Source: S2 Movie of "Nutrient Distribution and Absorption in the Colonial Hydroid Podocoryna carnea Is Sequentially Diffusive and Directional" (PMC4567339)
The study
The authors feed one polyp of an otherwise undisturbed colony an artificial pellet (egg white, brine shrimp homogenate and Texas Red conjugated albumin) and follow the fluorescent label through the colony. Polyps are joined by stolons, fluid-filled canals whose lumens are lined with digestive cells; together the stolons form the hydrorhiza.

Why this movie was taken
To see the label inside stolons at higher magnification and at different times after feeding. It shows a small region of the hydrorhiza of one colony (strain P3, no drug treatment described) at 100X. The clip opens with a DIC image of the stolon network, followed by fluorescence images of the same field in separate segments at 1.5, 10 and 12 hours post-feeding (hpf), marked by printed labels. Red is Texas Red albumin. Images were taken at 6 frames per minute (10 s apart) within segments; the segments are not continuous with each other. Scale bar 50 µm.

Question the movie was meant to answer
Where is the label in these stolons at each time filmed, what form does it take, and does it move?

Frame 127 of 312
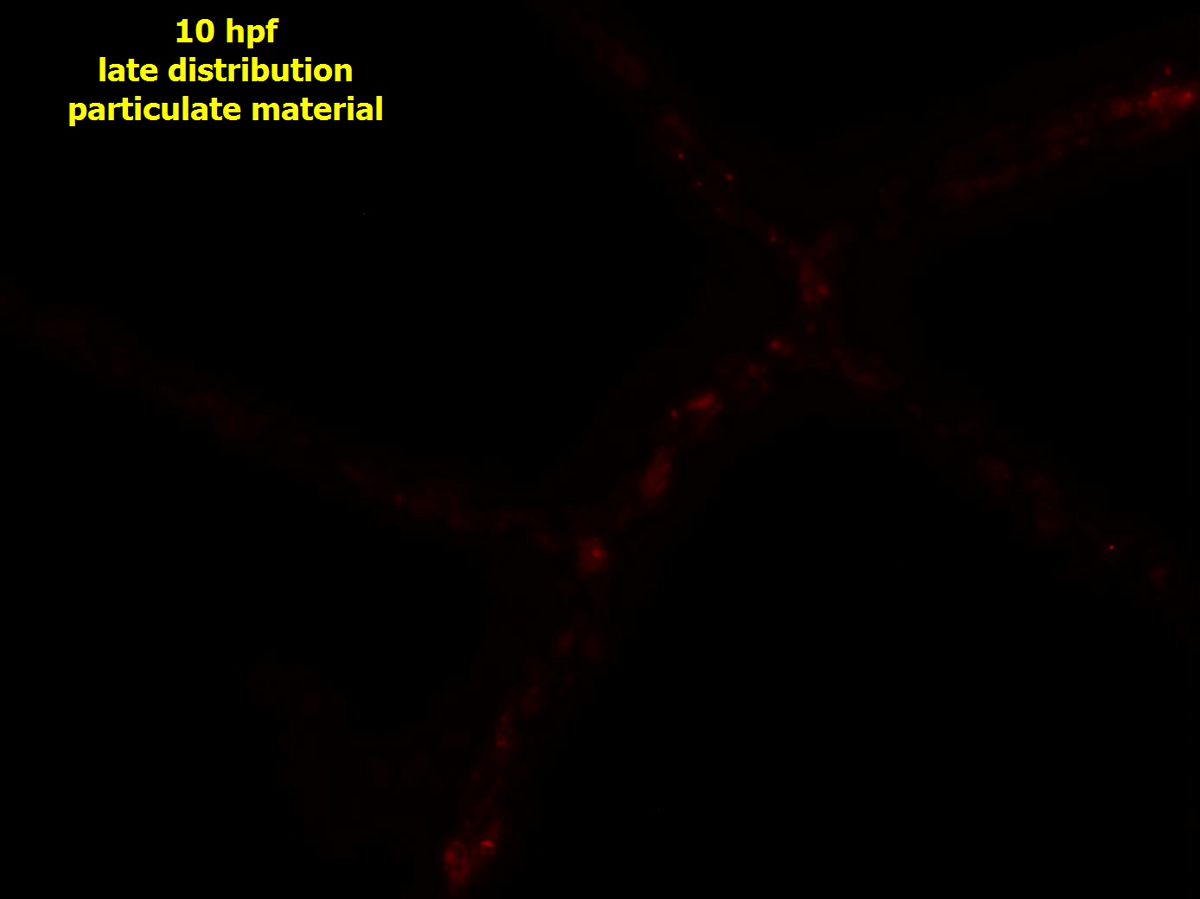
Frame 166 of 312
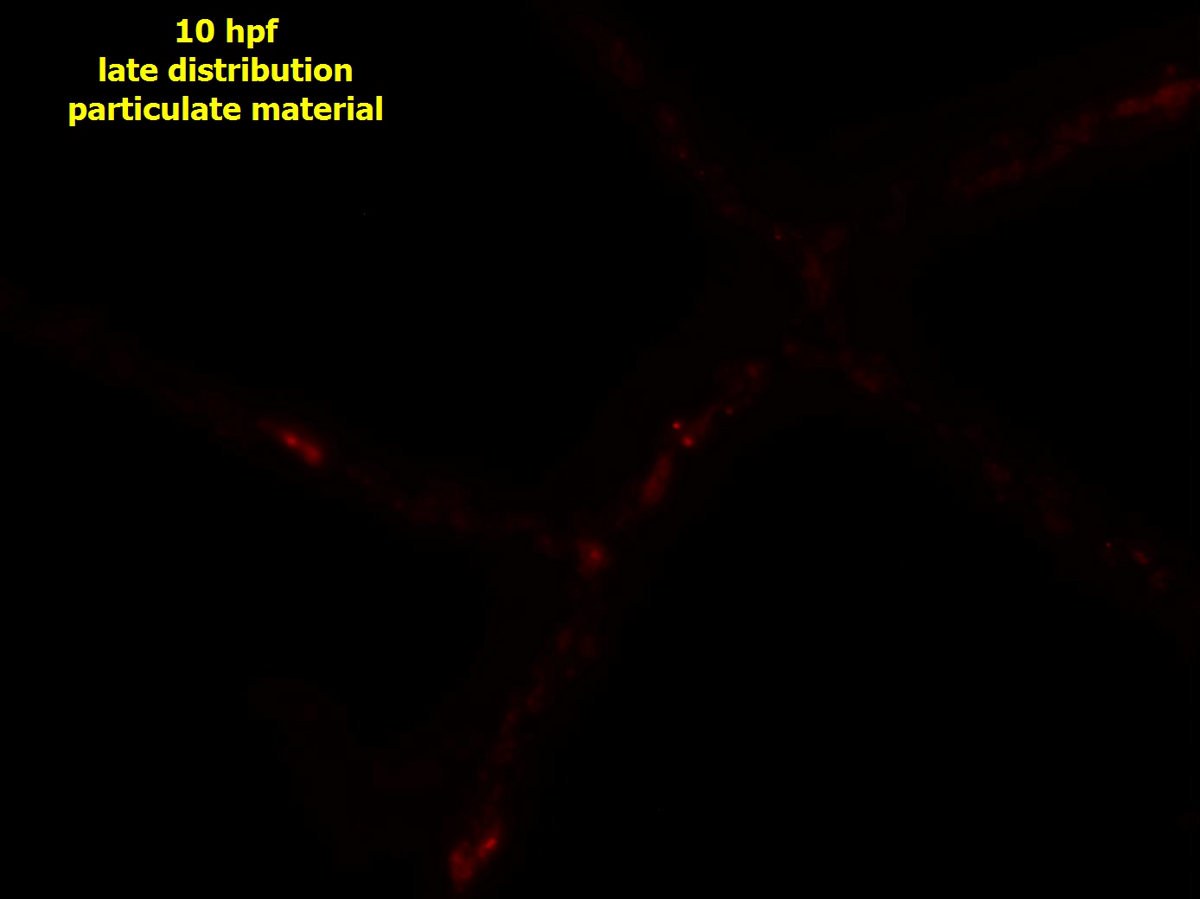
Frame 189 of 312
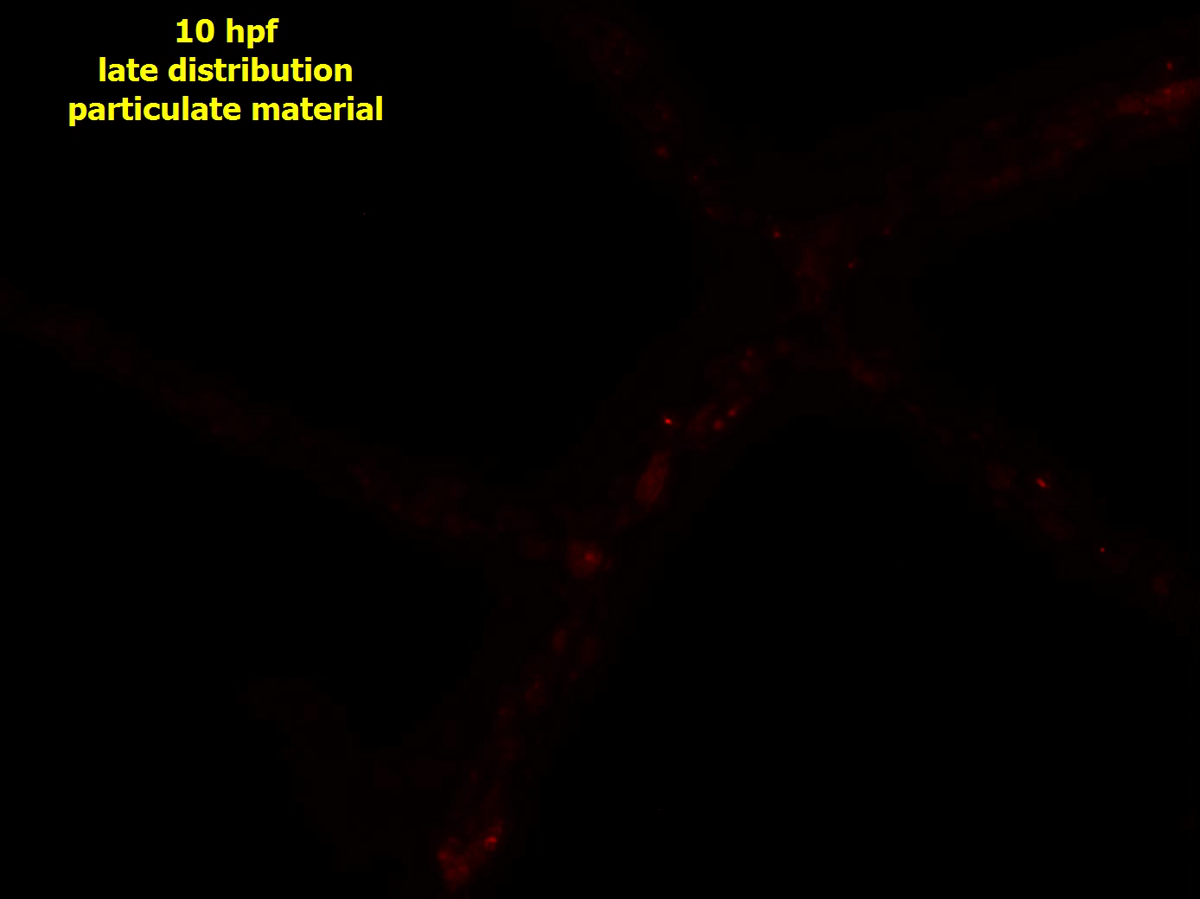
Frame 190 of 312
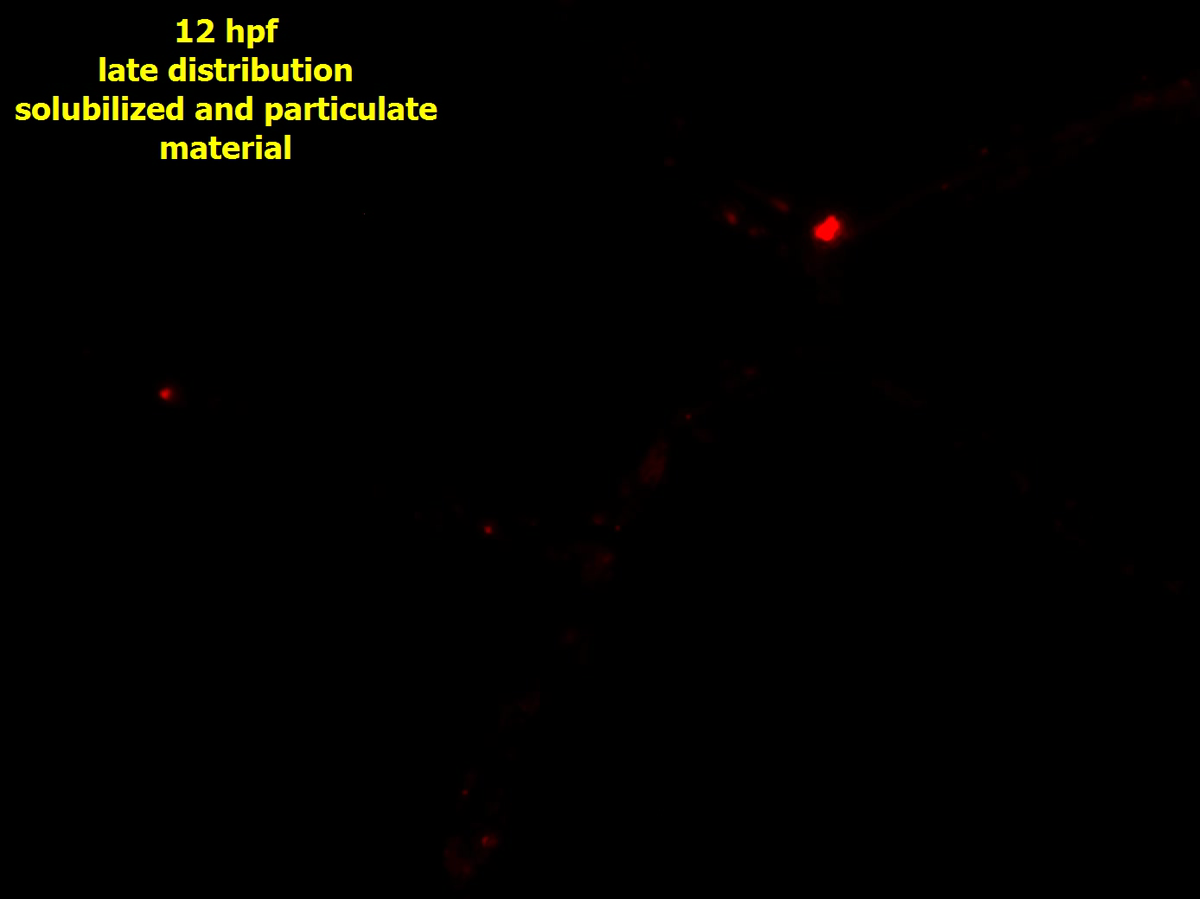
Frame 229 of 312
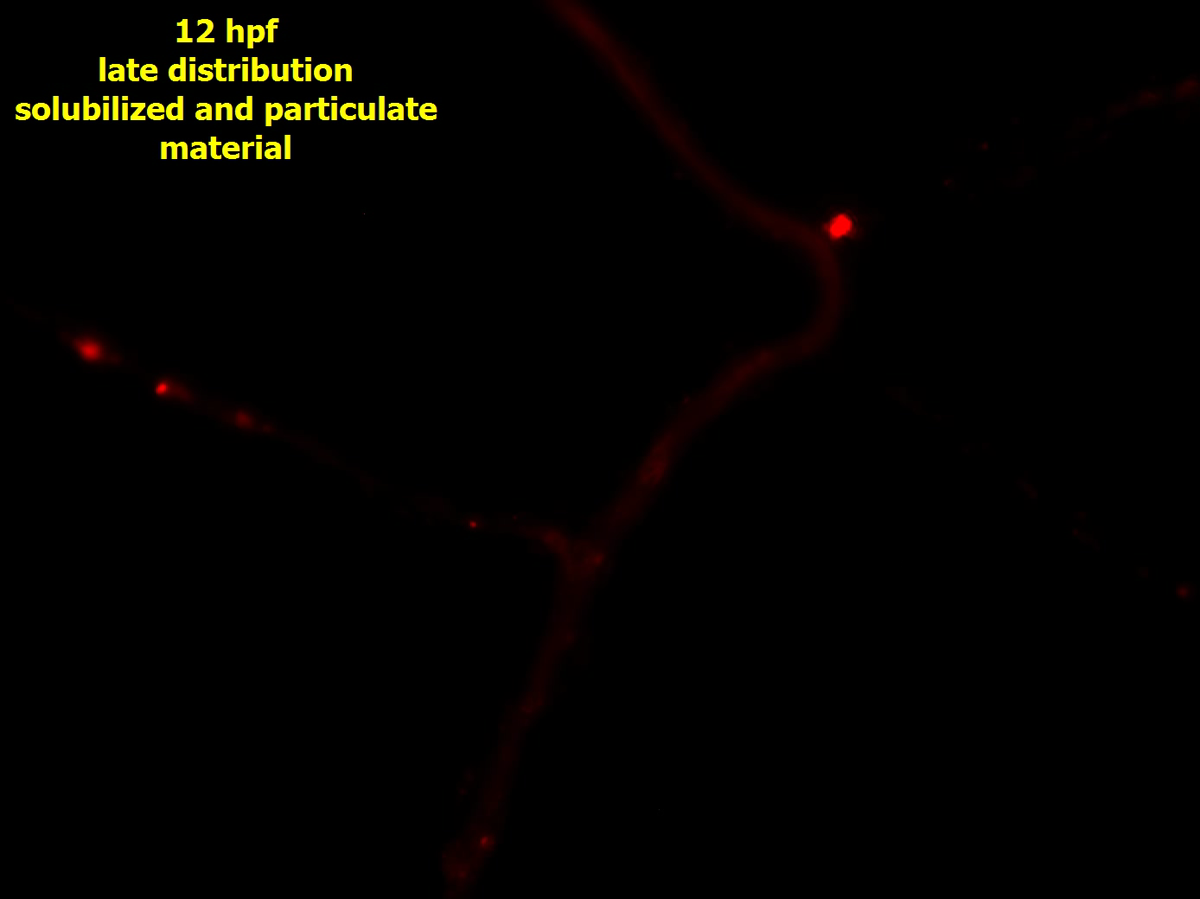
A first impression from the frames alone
Dense lumen loads return at 12 hours after a sparse 10-hour period. At 10 hours the lumens carry mostly separate particles and a few brief streams. At 12 hours large, bright loads fill whole canals (frames 238, 249) and a smooth glow pulses repeatedly, even though the display baseline is darker. Simple clearance would give steadily less lumen label. Inference: there may be a second, late release, such as the fed polyp emptying residue or digestive cells returning label to the lumen. Exposure differs and each segment lasts only minutes, so chance sampling is a real alternative.

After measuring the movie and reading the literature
Late food release: real, but already published
In one filmed hydroid colony, more large loads of labelled food were seen in the canals 12 hours after a meal than at 10 hours, but different picture settings could explain part of the gap and the late release itself is already published.

A hydroid colony shares food through fluid-filled stolons. After one polyp is fed, labelled protein flushes through, is taken into digestive cells, and later appears in the canals again. The first reader saw sparse canals at 10 hours and heavy loads at 12, and guessed at a second release.

The test the claim most needs cannot be run: the same exposure at both times, in several colonies. What can be run is mixed. Bright spots at 12 hours have cut-off skirts, as a raised black level could give, and stretching the 10 hour signal fivefold makes large loads about as frequent as at 12 (14 of 59 frames against 26 of 123). Typical frames hardly differ (median 1.29 against 1.41), and the first and last six minutes of the 12 hour clip are as quiet as the 10 hour mean. One of five stolons carries less at 12 hours, so 'all stolons' is wrong.

Taken as displayed, the contrast is there. Large moving loads occur in 1 of 62 frames at 10 hours and 26 of 123 at 12, as 1 event in about 10 minutes against 11 in 20.5. Glow along the middle canal occurs in 1 of 62 against 19 of 123 frames, and four of five stolons rise. A threefold stretch does not close the gap (5 of 59), and walls dim rather than brighten (slope 0.27). The detector finds S1's early loads and none after about 1.7 hours. All this is one colony and one clip per time.

The wider inference, a late second release, is the paper's own result. It reports that label is cleared, re-enters after about six hours as particulates that sometimes dissolve, and comes from the fed polyp. Figure 6 shows particles and a filled canal in this field at 12 hours. Figures 3, 4, 8 and 15 and S5 Fig show late gains in other colonies; one Hydractinia movie shows particles rising from about 11 hours. The 10 hour clip is itself labelled late distribution, so release had begun by then.

Seen: moving loads and canal-filling label at 12 hours. Untested: their source, since the fed polyp is out of view, the cell process, and any true rise in release between 10 and 12 hours. Only the 10 to 12 hour comparison is not in the paper, and it rests on unmatched pictures. I give 12% to a separate 12-hour pulse. Fixed-exposure imaging from 8 to 14 hours, or the raw Dryad sequences, could decide it.

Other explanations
1. Chance sampling of one bursty late phase. For: quiet 6-minute stretches at 12 h match 10 h. Against: every continuous 62-frame window at 12 h exceeds the 10 h mean (min 1.73 vs 1.55), but the clip holds only about two independent windows. About 40%; compatible with the best explanation.
2. Exposure or contrast setting as the main reason for the difference. For: cut-off spot skirts, and a 5x stretch equalises load frequency. Against: wall slope 0.27, not above 1; 3x stretch gives 5/59, still below 26/123; the long canal glow was not tested against stretching. About 25%. It cannot explain the presence of loads at 12 h, only the contrast.
3. Stolon digestive cells returning label locally. For: walls dimmer at 12 h, if real. Against: walls and background darken together; loads move and fill canals; the paper attributes release to the fed polyp. About 10%.
4. A separate further release between 10 and 12 h. For: Fig 8 episode near 12 h and little change in Fig 4D. Against: other colonies; reconnection timing limits Fig 8. About 12%.
5. Rerouting among branches. For: 1 of 5 stolons falls while 4 rise. Against: no flow measured. About 15%, may add to any of these. Items overlap and do not sum to 100%.

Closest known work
PMC4567339 (the source, opened) is the nearest: same late re-entry of label, as particles that occasionally solubilize, episodic, attributed to the fed polyp. Left as new: only the unmatched-exposure count of loads at 10 h versus 12 h in one colony. PMC4659590 (opened by keyword passages): polyp contractions drive fluid; nothing on late release in passages seen. PMC4582120 and PMC3743812 not opened (abstracts): anatomy only. McConnell's Hydra 'capsules' known only as cited in the source.

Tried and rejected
Raw segment means (dominated by wall label and display offset). Gain correction from walls (r = 0.48, too weak). My first draft held that a display change was unlikely because walls darken while loads brighten; the stretch and spot-shape tests weakened that and I raised it from 5% to 25%. Frame 173 as a lumen load (edge glare). Positive control for the detector, S1: large loads in frames 45-285 (about 1.0-1.7 hpf), none later to about 2.2 hpf, agreeing with Fig 5 and the stated clearance near 1.8 hpf. S3 bright-spot fraction per 10,000 px: 69.6-91.6 at 7-10 hpf, 154.7 at 11, 208.1 at 12, 425.8 at 36; includes label in tissue. S6 and S4 cover the wrong times; S4 was opened but not measured.

